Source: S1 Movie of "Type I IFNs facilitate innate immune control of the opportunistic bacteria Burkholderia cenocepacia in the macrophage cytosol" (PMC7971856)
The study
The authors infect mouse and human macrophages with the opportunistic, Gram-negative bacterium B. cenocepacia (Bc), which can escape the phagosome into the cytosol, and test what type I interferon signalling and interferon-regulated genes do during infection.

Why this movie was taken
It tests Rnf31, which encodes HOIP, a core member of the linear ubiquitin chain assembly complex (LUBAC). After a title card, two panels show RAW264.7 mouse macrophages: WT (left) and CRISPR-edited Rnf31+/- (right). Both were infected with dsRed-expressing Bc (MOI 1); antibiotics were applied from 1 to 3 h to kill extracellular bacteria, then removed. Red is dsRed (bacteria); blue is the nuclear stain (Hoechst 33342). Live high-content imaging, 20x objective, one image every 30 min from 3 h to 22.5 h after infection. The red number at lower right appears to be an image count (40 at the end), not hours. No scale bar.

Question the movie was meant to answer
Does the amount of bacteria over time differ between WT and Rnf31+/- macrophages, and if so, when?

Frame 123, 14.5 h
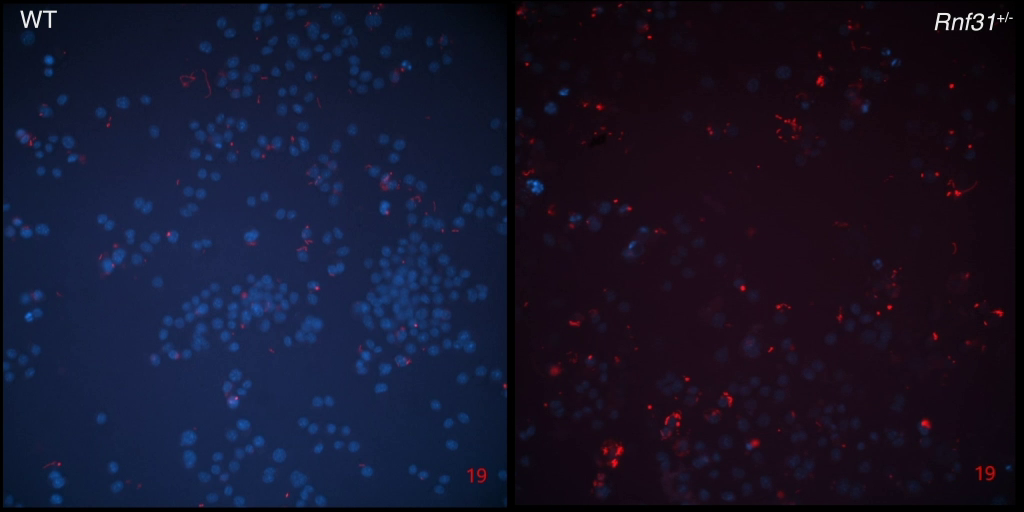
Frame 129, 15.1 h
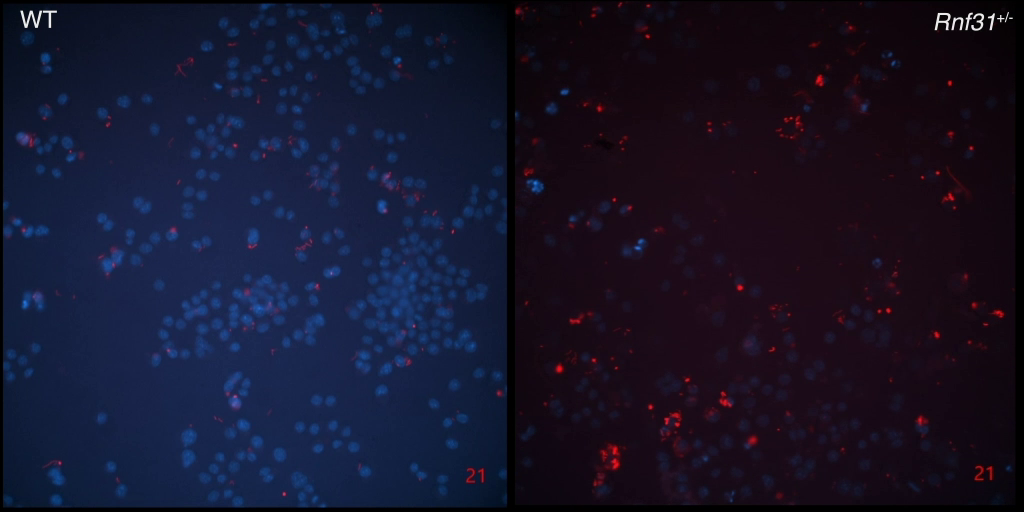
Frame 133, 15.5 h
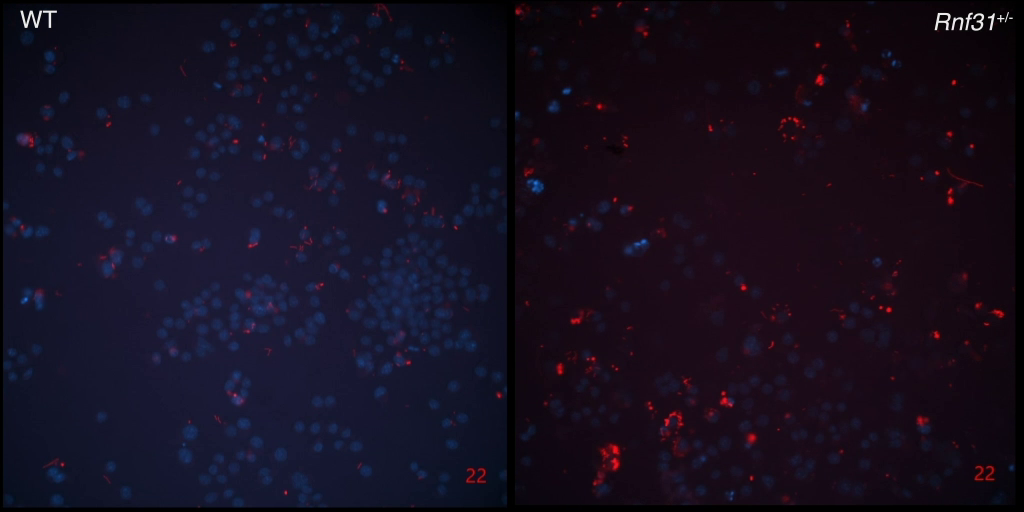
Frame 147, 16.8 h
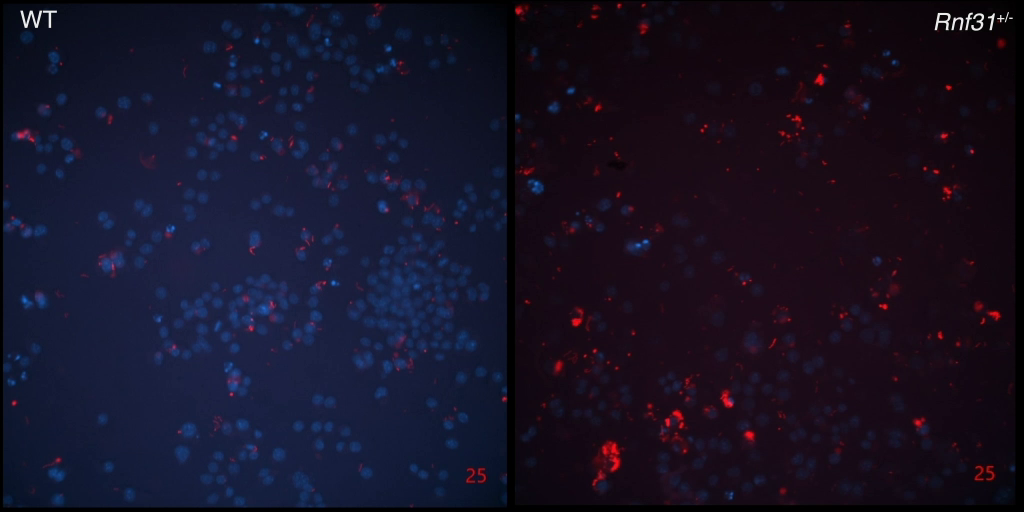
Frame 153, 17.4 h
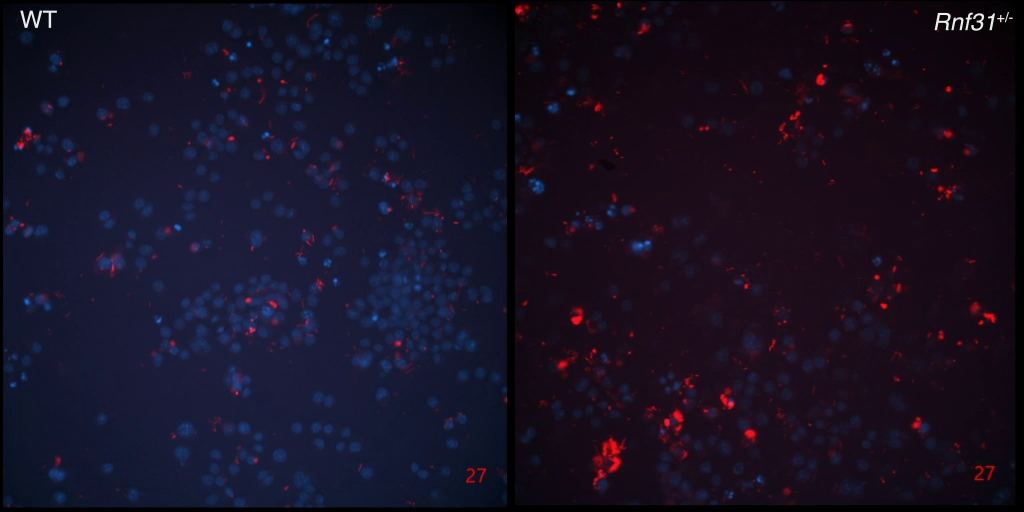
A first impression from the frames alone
WT nuclei gather into a ring and then a tight rosette around an infected site. Through image 19 this is a loose column of separate nuclei, one of them with dsRed beside it. At images 21-22 several nuclei are elongated and arranged as a ring, with dsRed at its lower end. By images 24-28 they form one compact, flower-like group of about half a dozen nuclei with bacteria among them. By image 33 the group has loosened again into a line with condensed or dsRed-overlapped bodies. The notes do not describe this sequence. Neighbouring macrophages may be crawling onto and engulfing an infected cell, or the cells may be fusing into a short-lived multinucleated cell. Infection-induced fusion is established for B. pseudomallei and B. thailandensis, but membranes are invisible here, so fusion is only a guess. Ordinary clustering is also possible.

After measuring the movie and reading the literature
Macrophage nuclei briefly bunch up around infected cell
In one place, five neighbouring macrophage nuclei, one of them beside bacteria, close into a ring and a tight bunch for a few hours and then loosen; contraction of this kind was rare and not clearly commoner around infected cells, so ordinary crowding plus one cell division is the likeliest reading, but without a membrane marker engulfment or fusion cannot be tested.

What would decide this cannot be run here: there is no membrane marker, no uninfected movie, and I counted group contraction rather than rosettes. Within those limits the observation holds and a special cause is not supported.

In one place in the wild-type field, macrophage nuclei close into a ring, become a flower-like bunch and then loosen. It is resolved in a single channel and is not made by repeated frames or flicker.

Following the group from the first image changes its meaning. Three of the four founding nuclei are neighbours throughout, and the fourth, with bacteria beside it, lies just below. They tighten slowly for hours. At images 15-16 the right-hand nucleus divides, so part of the gathering is a birth, not an arrival. The infected nucleus then moves up and the bunch closes at image 23. A condensed nucleus shows at the edge at image 24, origin unclear. By images 33-40 the spread is back near its pre-ring value, with bacterial masses and condensed nuclei at the lower end.

Does infection cause it? Four-nucleus groups shrank by more than 20% in 6 h in 3 of 281 infected and 11 of 985 uninfected groups in this field, and in 4 of 511 against 19 of 2282 over all four panels. But at 25% the field gives 3 of 281 against 4 of 985, and at 15% 12 of 281 against 23 of 985, both leaning towards infection. The lean rests on few, overlapping events, one of them the target, and is missing in Rnf31+/-. Single-nucleus convergence shows no excess in WT after image 10, while Rnf31+/- has an excess of both convergence and divergence. A small effect is therefore possible. The event itself is unusual, about 0.5% of groups.

A second flower-like ring, in Rnf31+/-, ends as four nuclei condensed within one interval, as if in one multinucleate cell; dsRed touches its edge but is not seen inside. It shows that such shapes arise without bacteria at the centre, but it is neither a clean control nor evidence for fusion of the target.

The paper uses the movie for bacterial load; Fig 5, S6 Fig and Fig 6 do not follow cell groups. The nearest paper opened scores such bunching in RAW264.7 with B. pseudomallei and records ordinary clumps in 0.52% of uninfected clusters. What remains new is one unlabelled time course beside B. cenocepacia. Ordinary crowding plus a division is about 70% likely; attraction or engulfment 17%, fusion 9%. Low interest.

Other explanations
1. Neighbours drawn to, or engulfing, an infected or dying cell: about 17%. For: the infected nucleus ends inside the bunch at image 23 with bacteria between nuclei; WT counts lean this way at the 25% and 15% cuts. Against: no excess at 20%; the infected nucleus was not condensed when the ring closed and was the one that moved most; matched single-nucleus convergence in WT shows no excess at images 11-20 or 21-34. Engulfment itself untested.
2. Fusion into a short-lived multinucleate cell: about 9%. For: ring of nuclei with a dark centre; fusion is established for B. pseudomallei and B. thailandensis in RAW264.7. A second ring, in Rnf31+/-, shows several lobes closing into a flower at about images 11-24 and then four condensed nuclei within one 30-min step (frames 142-146), as one multinucleate cell might; dsRed touches its edge from frame 90 although none is seen inside, so it is not a clean uninfected control, and its lineage before frame 82 is unclear. Against, for the target: the solitary division argues the cells were separate before the ring (it says nothing about later); the nuclei later shift relative to each other and loosen. Both are weak without a marker.
3. Focus or projection overlap: about 4%. Contributes to the tight look after image 23, but the ring at images 19-22 is resolved.

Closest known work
Nearest: PMC4077104 (opened, passages). Hoechst high-content imaging of RAW264.7 with B. pseudomallei at 20x, nuclear bunching used to score giant cells; 6.6% of clusters score positive when infected and 0.52% in mock, the latter attributed to ordinary cell clumps. Same cell line, stain and appearance; differs in species, in fixed rather than live cells, and in having a cytoplasm dye. Left as new here: only the time course of one bunch beside B. cenocepacia, cause untested.
PMC7082077 (opened): tightly packed nuclei in IFN-signalling-deficient BMDMs with B. thailandensis, shown to be fusion by two-colour mixing. Differs in species, cells, genotype (our event is in WT) and proof.
PMC5626464 (opened): T6SS-5-dependent fusion of RAW264.7 by B. thailandensis; passages read do not mention B. cenocepacia.
PMC5319838 (opened): macrophages pick up dead M. tuberculosis-infected macrophages and die in turn; resembles rival 1, imaged every 10 min.
PMC5501683 (opened): B. cenocepacia in zebrafish, phagocytes, mainly neutrophils, recruited around infected macrophages.
Checks (titles and openings only) returned no report of B. cenocepacia-induced macrophage fusion; absence there is weak evidence.

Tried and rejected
Nuclear detection and linking in S1 (a check gave no output). Change over 3 h in mean distance to the four nearest nuclei, matched on starting distance, share converging by more than 4 px, infected vs uninfected: WT 13.8 vs 11.5% (images 1-10), 5.4 vs 6.8% (11-20), 4.8 vs 5.4% (21-34); Rnf31+/- 9.9 vs 16.0%, 20.7 vs 11.7%, 17.1 vs 13.3%. The two later Rnf31+/- values and the first WT value go against my reading. In later Rnf31+/- images divergence is also raised (18.9 vs 13.3%, 15.3 vs 8.2%), which suggests noisier detection among saturated red, but attraction is not excluded there. Group contraction test with red-dominated blobs removed, both movies, three cut-offs (all in best_explanation). I withdraw the earlier claim that the Rnf31+/- rosette is bacteria-free: dsRed lies at its edge. Other sites viewed: WT checks (infected cells without a new rosette), S2 infected cell at a check (bacteria grow, no neighbours arrive), Rnf31+/- checks. No calls remain for further tests.

